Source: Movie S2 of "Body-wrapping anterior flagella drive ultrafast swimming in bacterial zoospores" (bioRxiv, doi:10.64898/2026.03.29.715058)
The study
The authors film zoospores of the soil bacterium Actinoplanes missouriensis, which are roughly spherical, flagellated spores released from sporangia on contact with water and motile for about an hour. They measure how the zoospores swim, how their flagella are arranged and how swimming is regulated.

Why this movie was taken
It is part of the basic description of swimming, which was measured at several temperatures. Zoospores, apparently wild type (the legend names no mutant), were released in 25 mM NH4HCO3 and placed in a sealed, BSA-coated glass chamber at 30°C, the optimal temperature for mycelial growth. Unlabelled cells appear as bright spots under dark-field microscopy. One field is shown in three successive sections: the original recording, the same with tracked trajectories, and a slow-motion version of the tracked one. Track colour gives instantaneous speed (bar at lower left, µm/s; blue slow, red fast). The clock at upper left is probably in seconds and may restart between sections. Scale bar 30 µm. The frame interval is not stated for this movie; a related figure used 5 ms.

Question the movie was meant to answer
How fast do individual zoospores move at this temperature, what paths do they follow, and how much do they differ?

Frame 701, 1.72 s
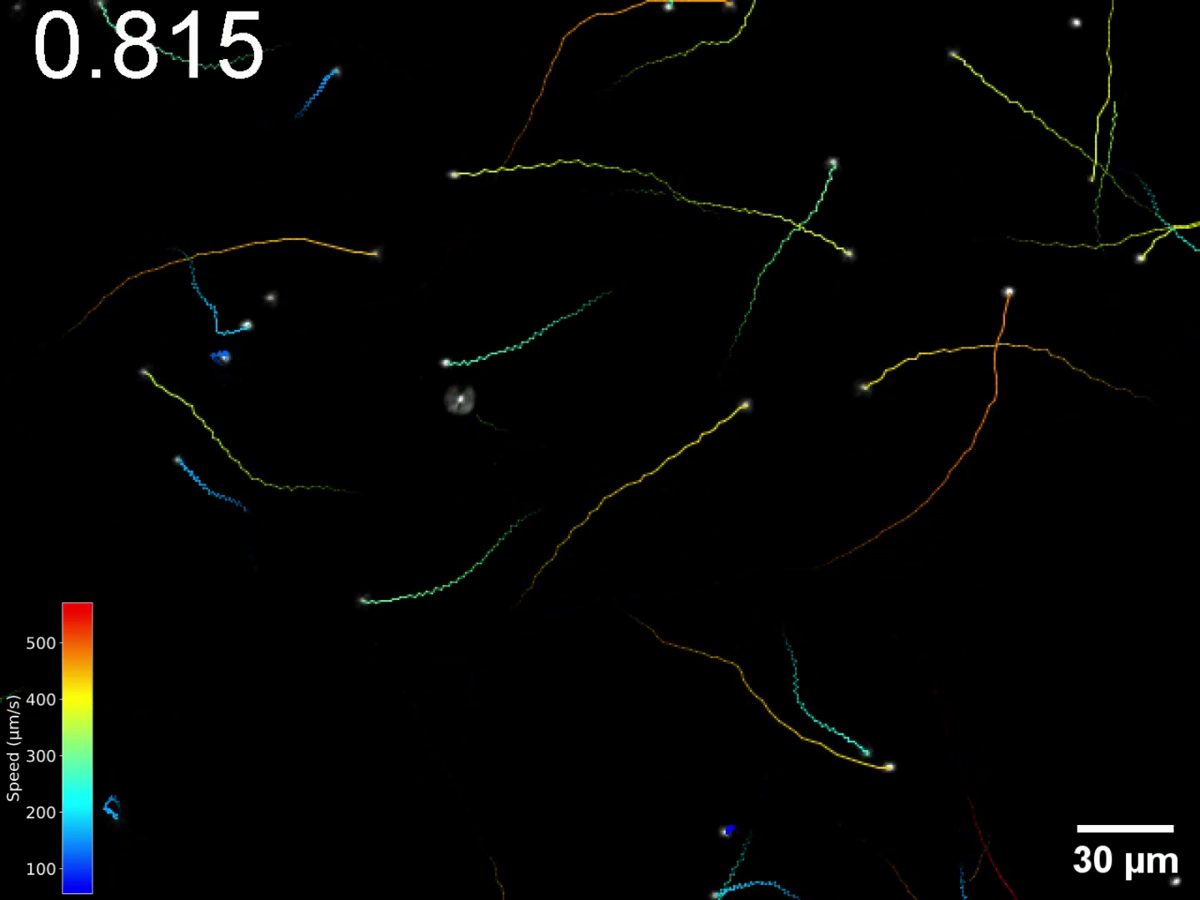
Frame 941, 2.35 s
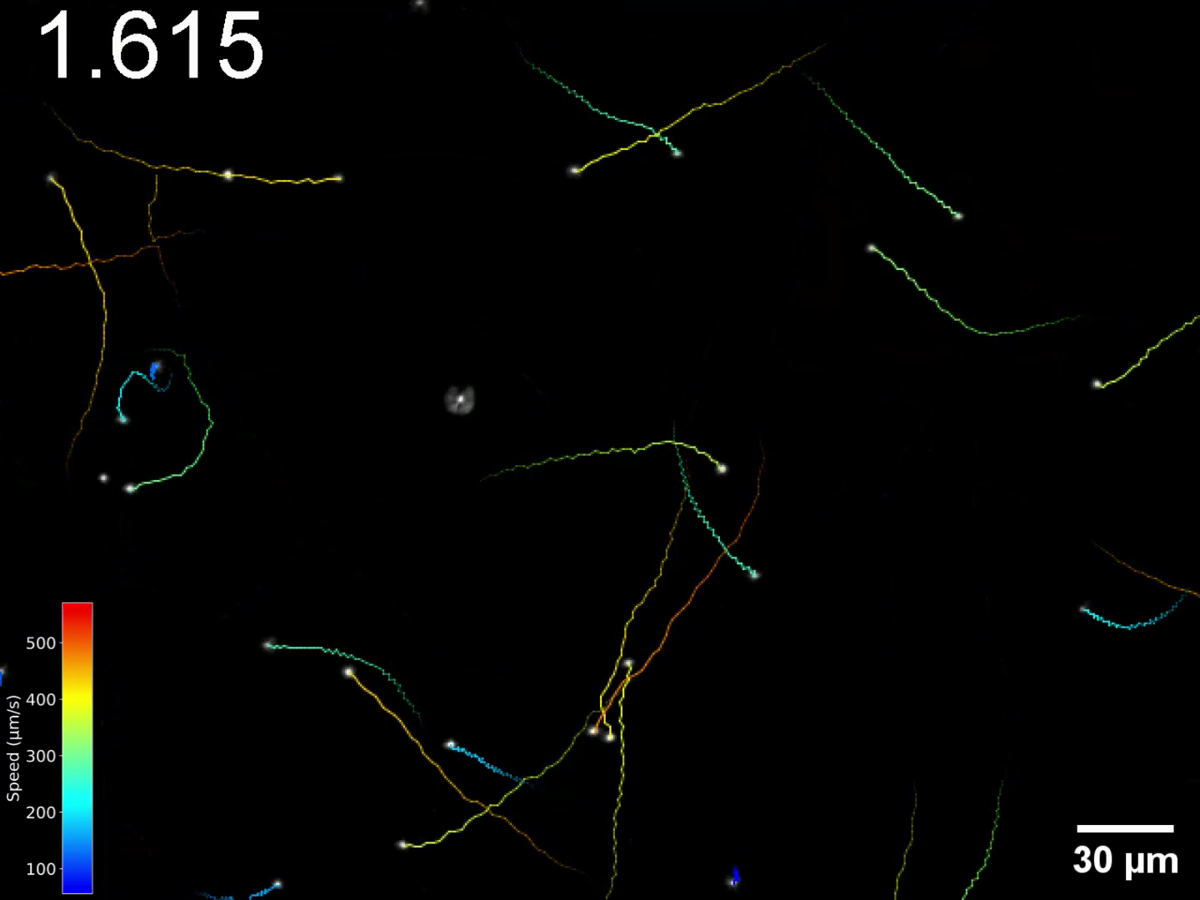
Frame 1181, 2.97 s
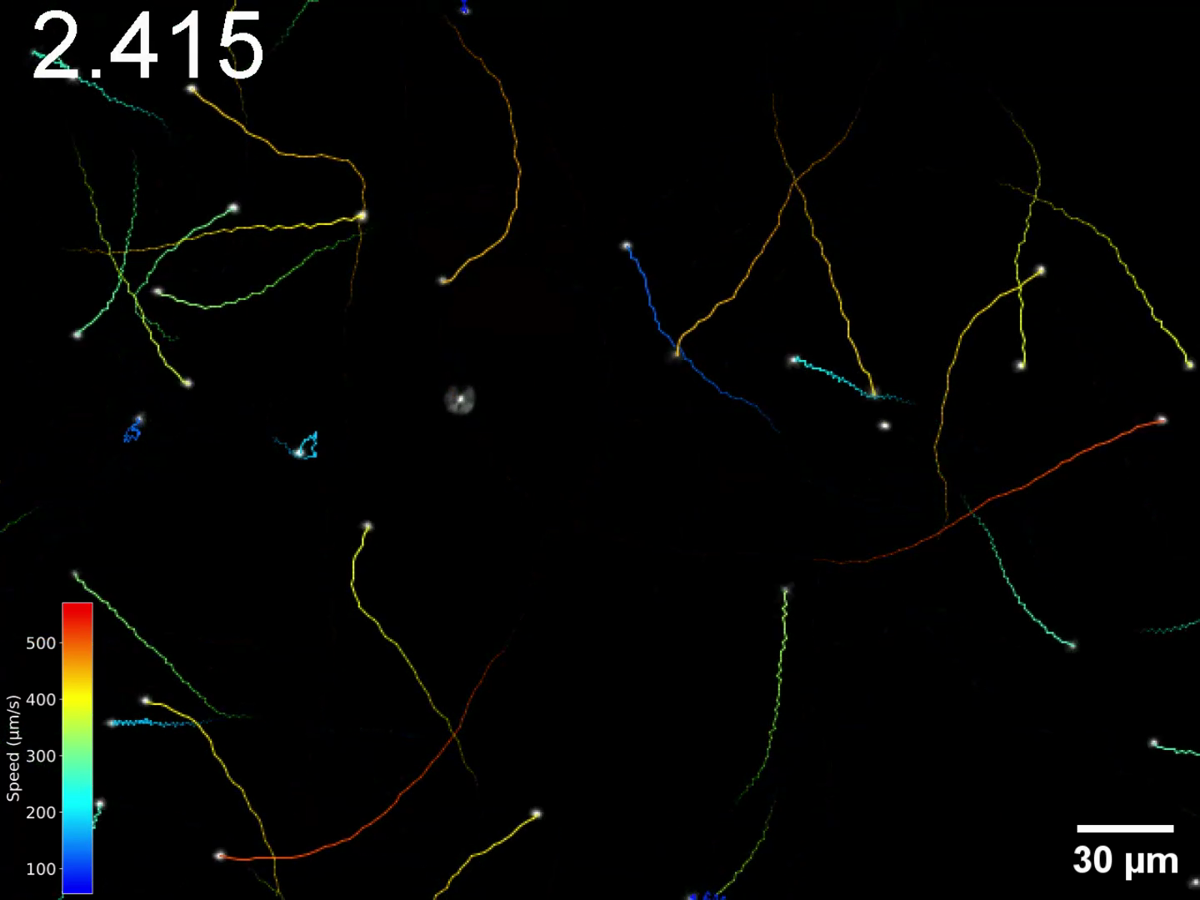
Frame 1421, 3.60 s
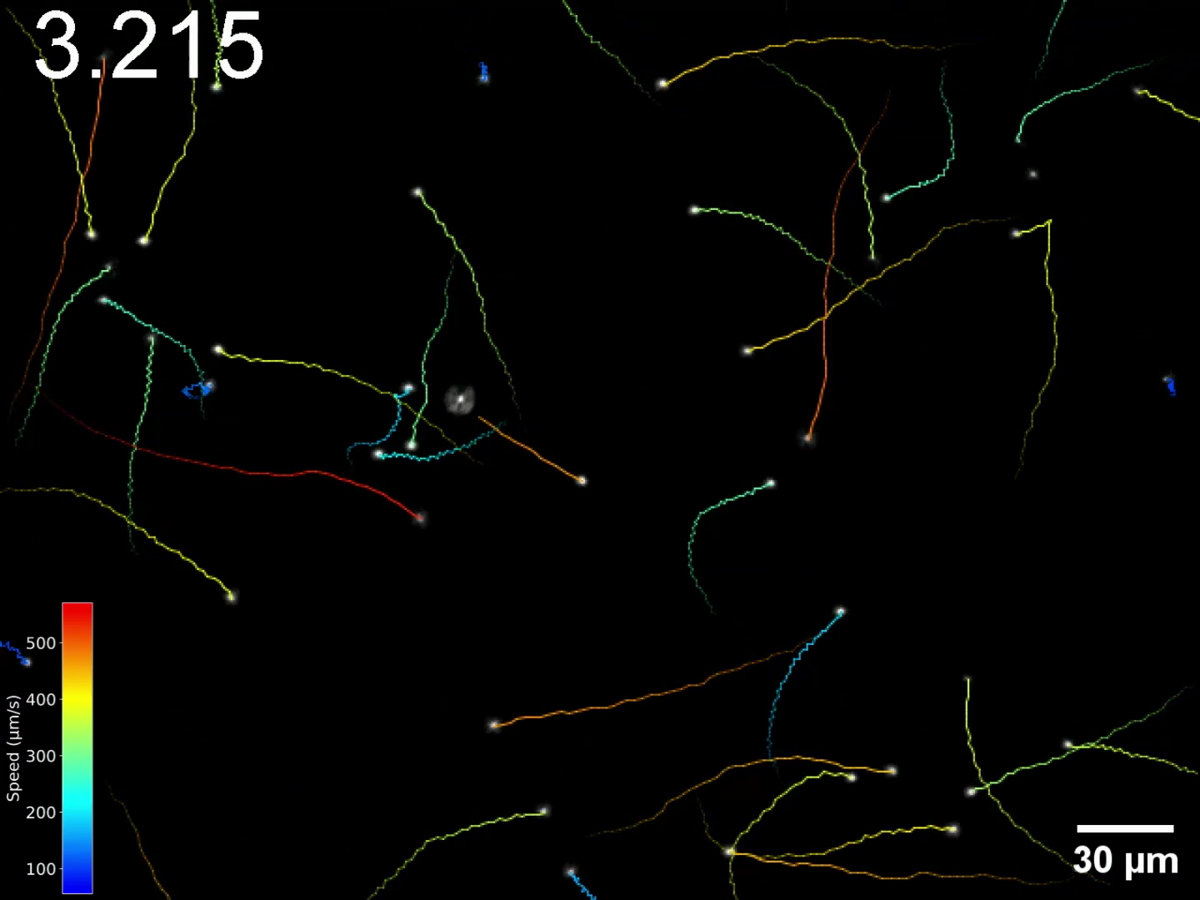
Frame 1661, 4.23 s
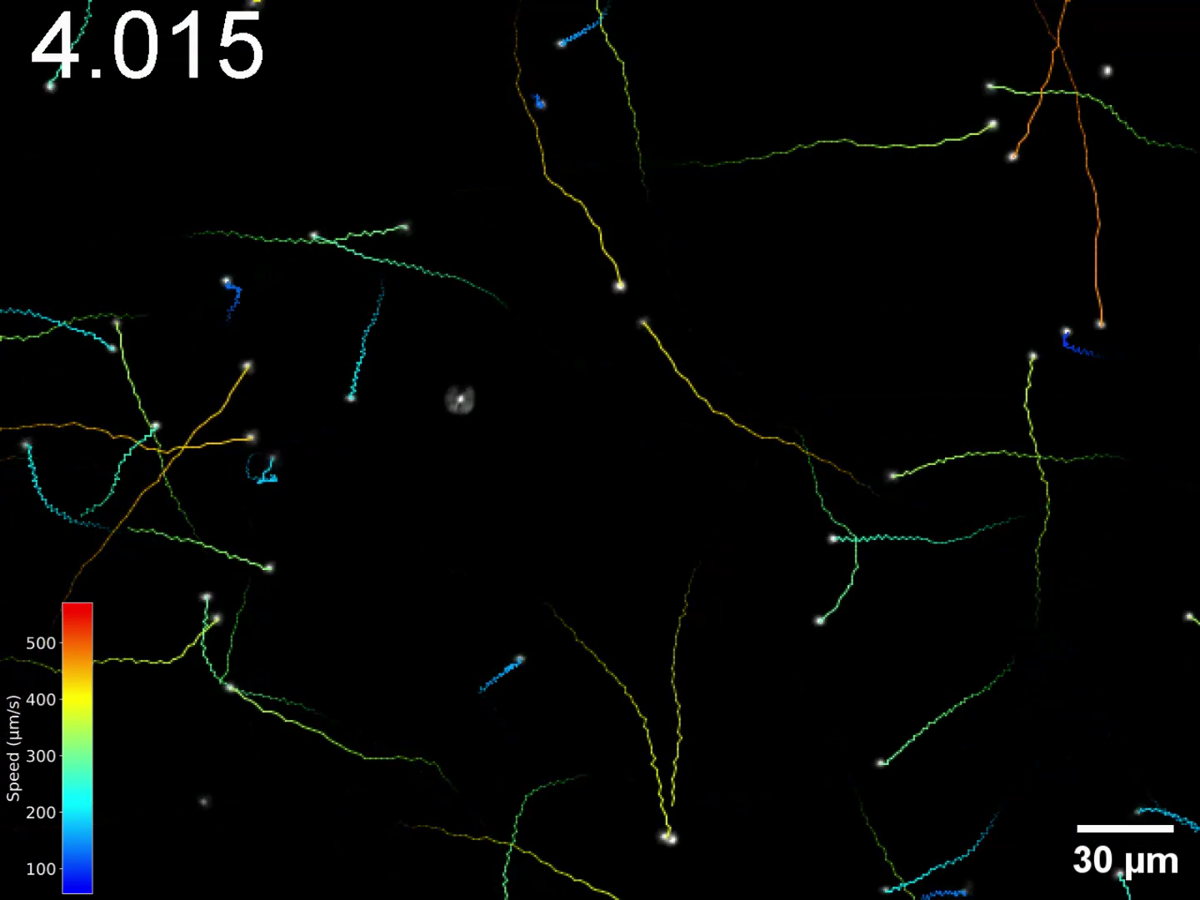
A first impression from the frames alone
Creeping zoospores may form a distinct class that stays in the focal layer for seconds. Seen: one creeper, apparently the same individual, stays in a patch some 50 µm across for almost the whole 5 s. It wanders to one side, returns near its start, then moves off in another direction. The lower-middle cell barely moves at first, then progresses fairly steadily at roughly 15-20 µm/s. The later two creep in different directions for about 2 s or more, so common drift cannot explain them. Their colours imply higher step speeds than their net progress, consistent with bodies jiggling or rotating without effective thrust, although localisation error also contributes. Few cells appear between these creepers (about 15-45 µm/s net) and the slow swimmers (100-200 µm/s), so there may be two states rather than one broad distribution. Possible causes are few or stalled flagella, opposing flagella, cells just starting or ending motility, or weak association with the glass.

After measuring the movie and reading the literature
A few fast-swimming bacterial spores only creep
In one 5-second film of bacterial spores that mostly swim at 200 to 500 micrometres per second, four (of about 188 tracks) made net progress of only 20 to 40 for two to five seconds, and the film is too small to say whether they are a separate class or the slow end of one.

What could not be tested comes first. Whether creeping zoospores form a class needs many cells, longer following, flagellar imaging and height; one 5 s film gives none of these, and the gap test it does allow came out mixed.

The creepers are real. Most zoospores cross the field at 200-500 µm/s, but four individuals make net progress of only 20-40 µm/s for 2.3 to 5 s: A left of the fixed particle, B in the lower middle, C at the top, D at the right edge. A fifth at lower right was not checked by eye. The fixed particle does not move. All four are found at predicted places in the untracked original, so the overlay did not create them. They move in different directions at the same time and about 6 to 14 times farther in 0.2 s than calculated for a Brownian sphere. They are weakly but actively moving; the cause is unseen.

For a separate class: of 188 tracks, 5 have medians below 50 µm/s and none lies between 40 and 78. Against it: the interval was noticed after the fact, the low group is 4-5 cells, and by 0.2 s windows there is a dip and not a void (13.8% below 50, 6.1% at 50-100, 9.8% at 100-200); A and D themselves spend 25% and 32% of windows at 50-100. Four tracks at 78-95 µm/s exist, but several turn, which lowers net speed. I favour the slow end of a broad distribution, at about 60%.

The colours mislead. The legend says instantaneous speed, yet each inspected track keeps one hue, as a track mean would. For the three readable creepers they give 2.4 to 3.5 times the net speed. One identity swap is visible: at frames 1253-1261 a swimmer moving at 335 µm/s passes C and leaves unlabelled, while C takes over its track, so the swimmer is drawn in slow blue.

The paper does not discuss creepers but plots slow cells: about three at 55-70 µm/s at 30°C, a tail at 33°C, a separate low cluster at 37°C (Fig. 1b), and many WT cells at 10-50 µm/s in dilute suspension (Fig. 4b). The colour bar matches the 30°C range, so creepers are probably in that figure at step-path values (inference). No other movie tests this condition, and my S8 count failed its control. Searches of openly licensed abstracts found no paper on creeping zoospores of this species.

Conclusion: a real, modest finding. Four slow cells persist for seconds; class and cause remain open.

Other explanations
1. A discrete creeping state or class, about 25%. For: empty interval 40-78 µm/s among 188 track medians, dip in windows, persistence 2-5 s. Against: the interval was picked after seeing the data; only 4-5 cells; one field; 25-32% of A's and D's windows lie at 50-100; no verified switch to or from fast swimming.
2. Surface association or pili-mediated contact with glass, about 8%. The BSA coating argues against it; height not measured.
3. Fast cells swimming along the optical axis, about 3%. Against: 2-5 s in view would mean hundreds of µm of axial travel.
4. Dead cells with Brownian motion plus drift, under 2%. Against: displacements and differing directions.
5. Rendering or tracking artefact, under 2% for the creepers; they are in the untracked original. One track swap is shown (1 seen; total not counted): at frames 1253-1261 a swimmer at net 335 µm/s passes C, leaves to the left unlabelled, and C inherits its track and colour. Its mean of 0.70 s at 371 and about 2.33 s at 60 predicts about 132 µm/s; the colour reads about 123. The smooth blue 'slow swimmer' is therefore an artefact.

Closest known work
Nearest, opened: source preprint 10.64898/2026.03.29.715058. Same organism; slow cells plotted in Figs 1b and 4b. What is left as new: net speed and 2-5 s persistence of four slow cells at 30°C in dense suspension, and the track-mean colouring with one identity swap.

PMC7010408 (opened by keyword only, no match; abstract from search): magnetotactic cocci above 500 µm/s on a double helical path. Same: fast small helical swimmers. Differs: organism; no creeping subset found in what I read.

PMC5155295 (not opened; abstract): Pseudomonas aeruginosa near surfaces, three trajectory classes by speed and curvature, with pauses. Same: slow classes near glass. Differs: organism and surface context.

PMC3569393 (not opened; abstract): A. missouriensis spores motile and chemotactic; no speed distribution in the abstract.

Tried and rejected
- First automatic detection counted trail pixels and text, with a wrong scale; redone.
- First tracker failed to seed A and E; reseeded at the heads. A therefore has no MSD curve.
- MSD intercept as localisation error: not used; the trail overlies the head and inflates jitter.
- S8 speed histogram: rejected, failed its positive control.
- Wholly immobile zoospores: the raw median shows only the fixed particle inside the field, apart from faint background and edge peaks.
- Slow smooth blue track as an intermediate swimmer: rejected; it moved at 335 µm/s.
- My first reading, 'class not supported', was softened to 'cannot tell': the empty interval 40-78 µm/s in track medians speaks for a gap.
- F and G as proof of a continuum: dropped, because turning and possible swaps lower their net speed.
- Fifth creeper: not checked by eye, not counted among the four.

